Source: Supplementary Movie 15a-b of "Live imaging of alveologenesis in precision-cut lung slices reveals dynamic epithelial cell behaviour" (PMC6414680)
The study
The authors cut 300 µm slices from the lungs of postnatal C57BL/6 mice, keep them alive in culture and film them for many hours to study how alveoli, the gas-exchanging air sacs, form after birth.

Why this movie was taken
It is part of a drug test using cytochalasin D, which inhibits actin polymerisation. Both panels show slices from postnatal day 3 mice. Left (A): control medium with the solvent DMSO. Right (B): cytochalasin D, 100 ng/ml. Drug or solvent was added 2 h before filming began. Green is an EpCAM-FITC antibody labelling epithelial cell membranes; magenta is SiR-DNA, labelling all nuclei. The letter "a" marks alveolar airspaces. Images are deconvolved widefield, a single plane from a z-stack, taken every 15 min for 14 h. The printed clocks read hours:minutes:seconds; at the end the right one reads 13:45, one interval behind the left. Scale bars 50 µm.

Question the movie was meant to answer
How do epithelial cells in the slice behave over 14 h with cytochalasin D, compared with solvent alone?

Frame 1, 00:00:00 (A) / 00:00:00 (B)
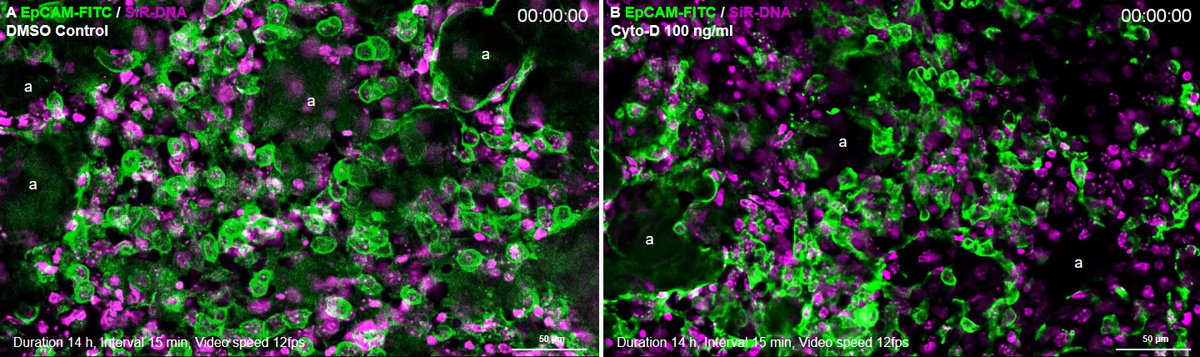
At postnatal day 3, the mouse lung is about to begin, or just beginning, to divide its wide saccules into alveoli. Epithelium lines each airspace: flat type 1 cells form the gas-exchange surface, and cuboidal type 2 cells make surfactant and act as progenitors. Beneath them, the septa hold fibroblasts, capillaries and immune cells. Reshaping this tissue should require actin, which supports the cell cortex, anchors junctions and pushes out protrusions. Cytochalasin D caps growing filament ends, so the comparison asks which epithelial behaviours depend on continued polymerisation.

Both slices begin as cellular tissue around open airspaces. EpCAM outlines many rounded or cuboidal cells, probably mostly type 2, singly and in clusters, while numerous nuclei without an EpCAM outline belong to other septal cells, or to flat epithelium too thin to resolve. In the control, thin curved epithelium borders one airspace. The drug-treated epithelium still has continuous membranes, connected chains of cells and a teardrop-shaped cell with a tapering tail, so two hours of drug has not abolished cell shape or contact. Speckles within many nuclei fit mouse heterochromatin; small, compact, bright nuclei could be leukocytes or dying cells. This is not an untreated baseline for the drug slice, and motility cannot yet be judged.

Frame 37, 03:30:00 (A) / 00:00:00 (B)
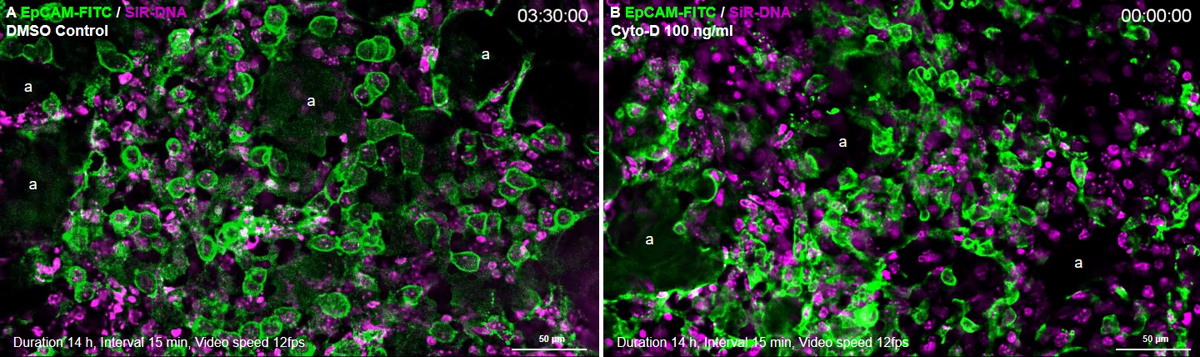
Control epithelial cells remodel their outlines while mostly keeping their places among their neighbours. An isolated oval cell draws out a point on one side over about the first two hours, ending lemon-shaped with a fine strand at its tip. A rounder, thick-rimmed cell nearby flattens and tapers later, mostly in the last hour or so. Meanwhile, two abutting cells keep their shared border, so shape change need not mean loss of contact. Such slow changes would fit actin turnover and cortical tension working against adhesions, though actin itself is unlabelled.

The fastest movement is in the debris-rich tissue between airspaces. Clumps and granules positive for DNA change place at almost every 15 min step, from about 02:00 at the latest, while epithelial outlines beside them stay put. Motile phagocytes carrying debris from cells damaged by slicing are a likely guess; no immune marker is present.

The curved lining of one airspace largely vanishes within the first 15 minutes, when many cells also come into or out of view together; no later interval changes nearly as much. This is more likely tissue settling through the focal plane than epithelial loss. Dimming nuclei could reflect bleaching or focus, so they do not establish cell death.

The cytochalasin D panel is still held at its first frame and clock 00:00:00, so its stillness says nothing about the drug yet.

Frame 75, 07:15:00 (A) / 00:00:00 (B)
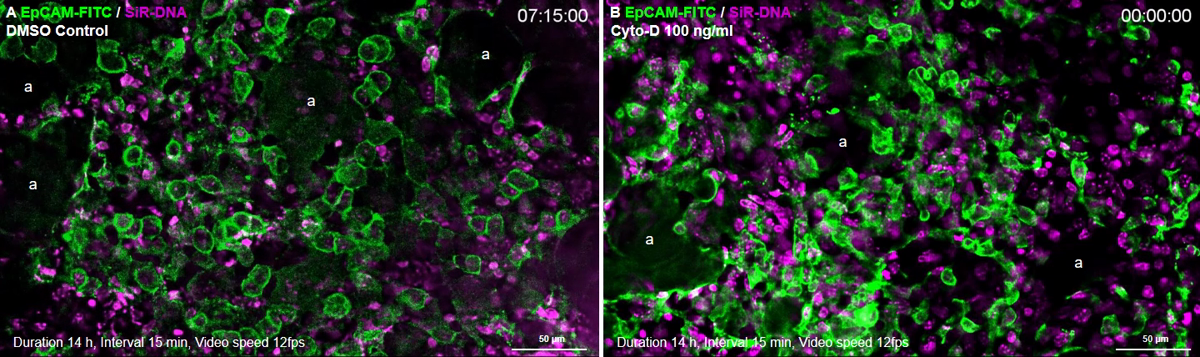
Control epithelial cells keep changing both shape and contacts over these hours, while most stay near their original positions. In the crowded tissue between airspaces, a round cell lengthens from about 05:00 into an almond shape, and its narrowed end closes the gap to its neighbour, touching or nearly touching it. Beside them, a bright, poorly resolved cluster opens into distinct ring-shaped outlines from about 05:15–06:00. An oval cell pressed against its edge then rounds, shifts by only a few micrometres and is visibly separated by 07:15. Focal drift could explain part of the clearer outlines, but the gap suggests that some contacts loosen while others form.

Two other pairs stay joined throughout, one of them lengthening as a unit, so adhesion is being adjusted locally rather than lost. Cortical tension and actin-linked junction turnover probably drive this, although pulling by unlabelled septal cells could also deform the epithelium.

Next to the cluster, granules positive for both DNA and EpCAM gather from about 05:30 into a ring about a cell wide, and a compact bright nucleus beside it changes position between frames. This could be a macrophage packed with epithelial debris: in similar slices EpCAM marked epithelium but not macrophages (PMC7658195), so engulfed material would explain the double signal. A dying epithelial cell is the alternative.

The cytochalasin D panel remains held at its first frame.

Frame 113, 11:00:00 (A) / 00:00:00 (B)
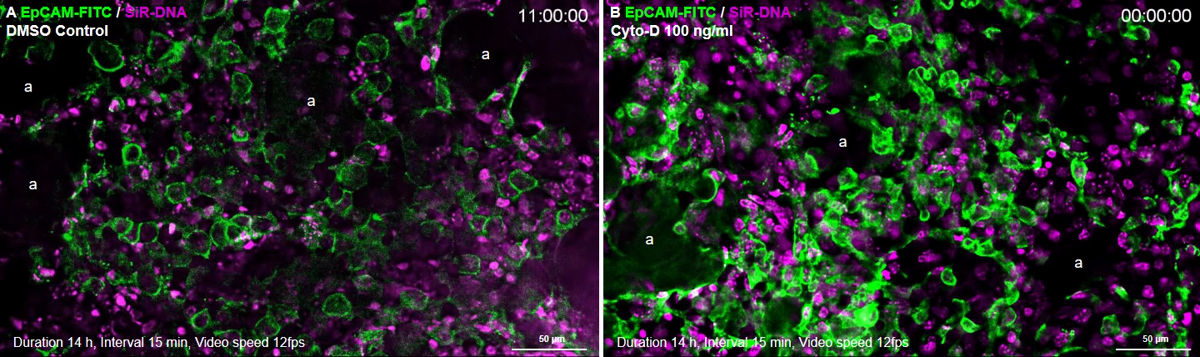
Control epithelial cells continue to reshape in place, and at least one loosened contact looks reversible. The oval cell that had separated from the cluster tapers at its lower edge from about 09:00 and has a distinct point by 11:00. Meanwhile it sits close to the cluster again, so the earlier gap is better read as a brief loosening, or a change of depth, than as lasting detachment. Rounding then tapering again would suit a cortex whose tension and adhesions are continually readjusted, probably through actin turnover. Nearby, the cluster's cells and a joined pair keep their shared borders.

One two-cell unit instead comes apart. Its EpCAM outline opens at one end at about 07:45, forms a U around the upper cell by 08:00–08:30, then breaks into fragments around the lower cell by 09:00–10:00. Orderly opening from one end suggests membrane breakdown in dying or retracting cells, or shedding or uptake of the antibody; tissue tilting out of the focal plane remains possible. Neither nucleus condenses visibly, so death is not established. The almond-shaped cell also fades after 09:45, but a thick-rimmed neighbour keeps a strong outline, so uniform bleaching cannot explain every loss. The granule-laden body beside the cluster persists.

The cytochalasin D panel is still held at its first frame.

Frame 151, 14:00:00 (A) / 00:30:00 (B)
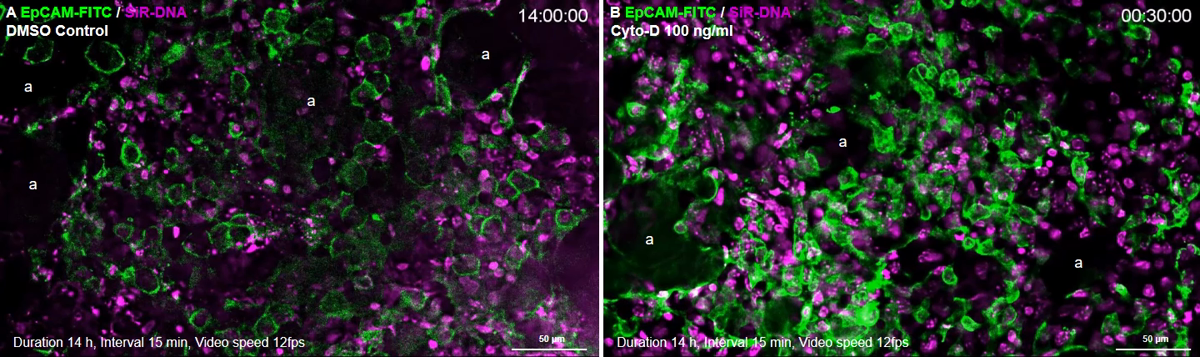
Control epithelium finishes its 14 h still reshaping locally, with most cells that can be followed remaining near their neighbours. The thick-rimmed cell, nearly round at 11:00, lengthens and draws up into a point by about 13:15–13:30, remaining egg-shaped at the end. The oval cell beside the cluster does the reverse: its lower point smooths away by about 12:15, before its outline breaks up and fades. The short row of joined cells keeps its shared borders as it dims. Such opposite changes in nearby cells suggest locally adjusted cortical tension and adhesion, probably through actin turnover, rather than one pull on the whole tissue.

The cytochalasin D slice now begins to play. By 00:30, about 2.5 h into treatment, epithelial outlines and nuclei keep nearly the same pattern. Bright EpCAM looks weaker than in the held image, but that step comes from a change in display as playback starts, before the clock moves; from 00:00 to 00:30 overall EpCAM is steady to slightly higher. The curved chain near the lower airspace becomes less continuous while some nuclei sharpen, which suits a slow local change of focus better than junction loss. Unlike the control, this slice makes no abrupt jump at the start.

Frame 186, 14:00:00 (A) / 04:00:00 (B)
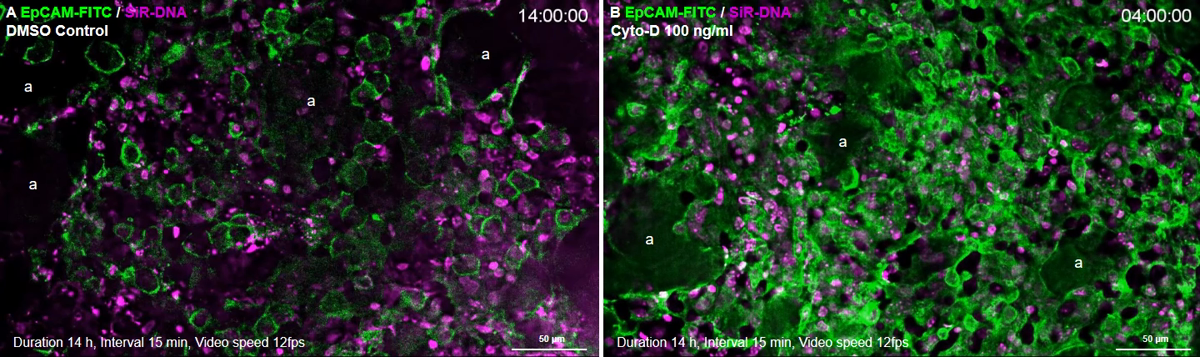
Cytochalasin D-treated epithelial cells largely hold their shapes and positions from about 2.5 to 6 h of treatment. A flask-shaped cell between the right-hand airspaces keeps its narrow tail and an angular cell keeps its outline; EpCAM-marked features shift by a median of only about 0.8 µm in 4 h, against about 1.5 µm over the control's first hours once focus had settled. Impaired actin polymerisation may be limiting new shape change and movement while existing contacts and tails persist.

EpCAM brightens across the tissue, but unevenly: it more than doubles around the right-hand airspaces and rises by only about a fifth on the far side. Thin curved linings, possibly flat epithelium, emerge around those airspaces from about 01:00–01:30. The unevenness points to tissue tilting or settling into view. Because haze also rises inside airspaces, antibody redistribution or out-of-focus light is likelier than new EpCAM synthesis. Cell-sized dark gaps, each about 7–8 µm across, stand out against it, perhaps capillary lumens, EpCAM-negative cells or small spaces.

Between the left-hand airspaces, groups of small, round, bright DNA bodies come into view from about 01:00 and multiply by 04:00, some arising as tight clusters of several. They could be dying cells breaking up or leukocytes with lobed nuclei; death is local, not widespread. A multilobed bright body also appears beside the angular cell by 04:00. The control remains held at 14:00.

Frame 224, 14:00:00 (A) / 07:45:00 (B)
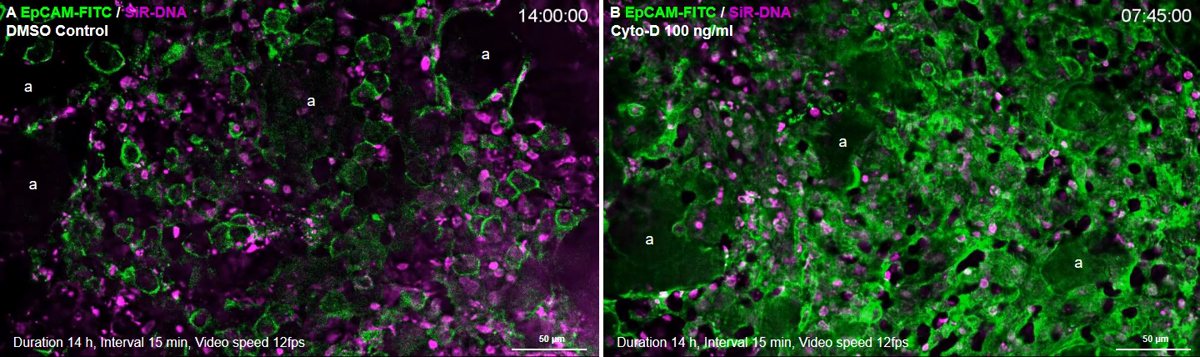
Cytochalasin D-treated epithelium stays largely fixed in place from about 6 to 9.75 h of treatment, and most shapes change little. A flask-shaped cell near an airspace keeps its rounded body and narrow neck, and the thin airspace lining stays put. An angular neighbour is a partial exception: its corners soften as its pointed end slowly becomes longer. Control cells pointed, rounded or loosened contacts over similar spans, so new shape change is probably slowed by the loss of actin polymerisation rather than abolished, while existing adhesions and residual filaments hold older shapes. Diffuse EpCAM haze may hide smaller movements.

A second exception is a ring-outlined cell beside an elongated EpCAM-poor gap. From about 06:15 to 07:00 EpCAM-positive material spreads between that gap and a rounder one, the ring fades, and the rounder gap narrows to a slit. Two compact, bright nuclear signals then appear there at about 07:15, one of them also EpCAM-positive. Death, arriving leukocytes or a change of depth could each explain this. Beside the angular cell, the multilobed bright body rounds into one dense ball by about 05:00–06:00 and stays, which would fit a condensing, dying nucleus, perhaps a leukocyte's.

The gaps look sharper and darker as faint nuclear signal within several fades, but they neither multiply nor enlarge overall. Many may be fluid-filled spaces or capillary lumens; a general loss of cells is not shown.

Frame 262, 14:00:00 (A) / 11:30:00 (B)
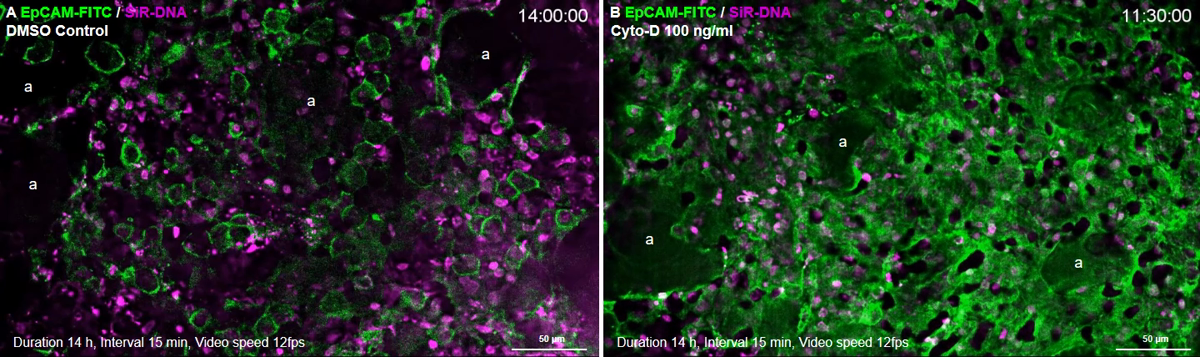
Cytochalasin D-treated epithelium remains largely in place from about 9.75 to 13.5 h of treatment, so the restraint is sustained rather than a slow start. EpCAM-marked features shift by a median of about 0.7 µm in 4 h. The flask-shaped cell stays in position, though its outline grows faint against the EpCAM haze by 11:30, so its shape is harder to judge.

Shape change is not abolished. The angular cell above the rounded airspace finishes drawing its pointed end into a tapered tail by about 09:30, becoming teardrop-shaped, then fills out below it. A ring-outlined cell near the upper-right edge, round at 08:15, looks more open and angular from about 09:30. Residual actin dynamics at this dose, passive pulling by neighbours or a change of depth could each explain these slow changes.

A few individual nuclei still change: a compact bright one appears by 08:15 and is smaller and angular within half an hour, and another beside a curved epithelial border dims, then brightens again by about 10:30. These could be mobile leukocytes, dying cells or nuclei moving through focus. One EpCAM-poor gap beside the rounded airspace enlarges, but the gaps' total area stays nearly constant, without clear epithelial retraction; fluid-filled spaces or slow settling are plausible.

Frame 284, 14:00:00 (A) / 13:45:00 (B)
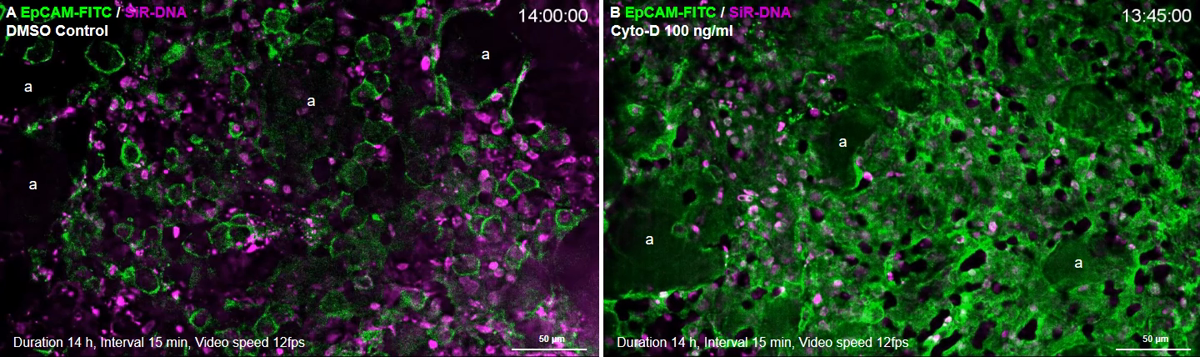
Cytochalasin D-treated epithelium shows almost no new reshaping from about 13.5 to 15.75 h of treatment. Around the lower-right airspace, the thin EpCAM-positive lining keeps its curve and corner, and a round, outlined cell above it stays in place with most nearby nuclei. The airspace neither collapses nor visibly subdivides, so its form can persist while actin polymerisation is inhibited, probably held by matrix, residual filaments and existing adhesions. The EpCAM-poor gaps also largely keep their shapes.

Changes are small: an elongated nucleus at the airspace edge dims by 13:45 while its compact neighbour remains, without visible fragmentation. Focus or local cell movement could explain this.

Over the whole comparison, EpCAM-marked features in the control shifted by a median of about 1.3 µm in 4 h, with about 19% moving over 3 µm; in the treated slice the figures were about 0.7 µm and 4%. All nuclei, not only epithelial ones, moved less, so the restraint spans the tissue. Control cells pointed, rounded and adjusted contacts; treated cells mostly held their form, although at least one slowly tapered. This supports a need for ongoing actin polymerisation in reshaping and movement, although haze, single-plane imaging and one slice per condition limit the conclusion.

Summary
In the postnatal lung, epithelium lines the airspaces above septa of fibroblasts, capillaries and immune cells. Its shape reflects cortical tension and adhesion, both dependent on actin.

In the DMSO slice, after a focus jump in the first 15 min, epithelial cells kept remodelling while mostly staying near their neighbours. One cell drew out a point by 02:00; an almond-shaped cell lengthened toward its neighbour from 05:00; an oval cell separated from a cluster by 07:15, lay close to it again by 11:00, then lost its point by 12:15. One two-cell unit broke open from 07:45. Granule-filled bodies, perhaps phagocytes, moved fastest. Mean EpCAM brightness fell to about a third by 14:00, probably mainly from bleaching and focus change.

The cytochalasin D slice, already exposed for 2 h, still had joined cells and tapering tails at 00:00. EpCAM signal and haze rose through 04:00, most around the right-hand airspaces. A flask-shaped cell held its form for hours, an angular one slowly tapered, and the airspaces kept their outlines to 13:45. EpCAM-poor gaps became distinct, then stayed stable.

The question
Partly. With solvent, epithelial cells repeatedly pointed, rounded and adjusted contacts, though mostly in place; sustained migration was not evident (A, 00:15 to 14:00, especially 05:00–07:15 and 11:00–13:30). Small movement is normal here: other P3 slices gave a mean net epithelial migration of 2.5 µm in 13 h (PMC7658195). With cytochalasin D, cells mostly kept their shape and position, without obvious tissue collapse (B, 00:30–13:45). EpCAM-marked features shifted by a median of about 1.3 µm in 4 h in the control and 0.7 µm with drug; about 19% and 4% moved more than 3 µm. A second DMSO slice from the same study's blebbistatin test also gave 1.3 µm. Nuclei in general moved less too, so the effect is not specific to epithelium. This supports a need for actin polymerisation in reshaping and movement, but at least one treated cell slowly changed shape. The drug slice has no pre-treatment baseline, haze hides cell borders, focus changes affect both panels, and there is one drug slice. Tracking replicate slices in three dimensions would be needed.

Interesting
Neighbouring control cells change shape in opposite directions, and one contact apparently loosens and recovers. This could mean tension and adhesion are tuned cell by cell. Moderately sure of the shape changes, less of the contact. Test: three-dimensional imaging with membrane and junction reporters, plus myosin inhibition.

EpCAM becomes diffuse in the drug slice, outlining dark gaps about 7 µm across, but fades in the control. The haze need not be a drug effect: the second DMSO slice also grows hazy in its first hours, then fades. The gaps stay similar in number, so they may be capillary lumens or unlabelled cells revealed by the haze. Low confidence in a drug effect. Test: raw intensities, an isotype antibody, endothelial labels and drug washout.

Control tissue contains bodies filled with DNA-positive granules that rearrange within 15 min, and compact DNA bodies gather in the drug slice by 04:00. These may be phagocytes clearing dead cells and debris left uncleared, respectively, since engulfment needs actin. Sure of the granules, unsure of their identity or of a difference between slices. Test: macrophage and neutrophil labels with a viability dye.

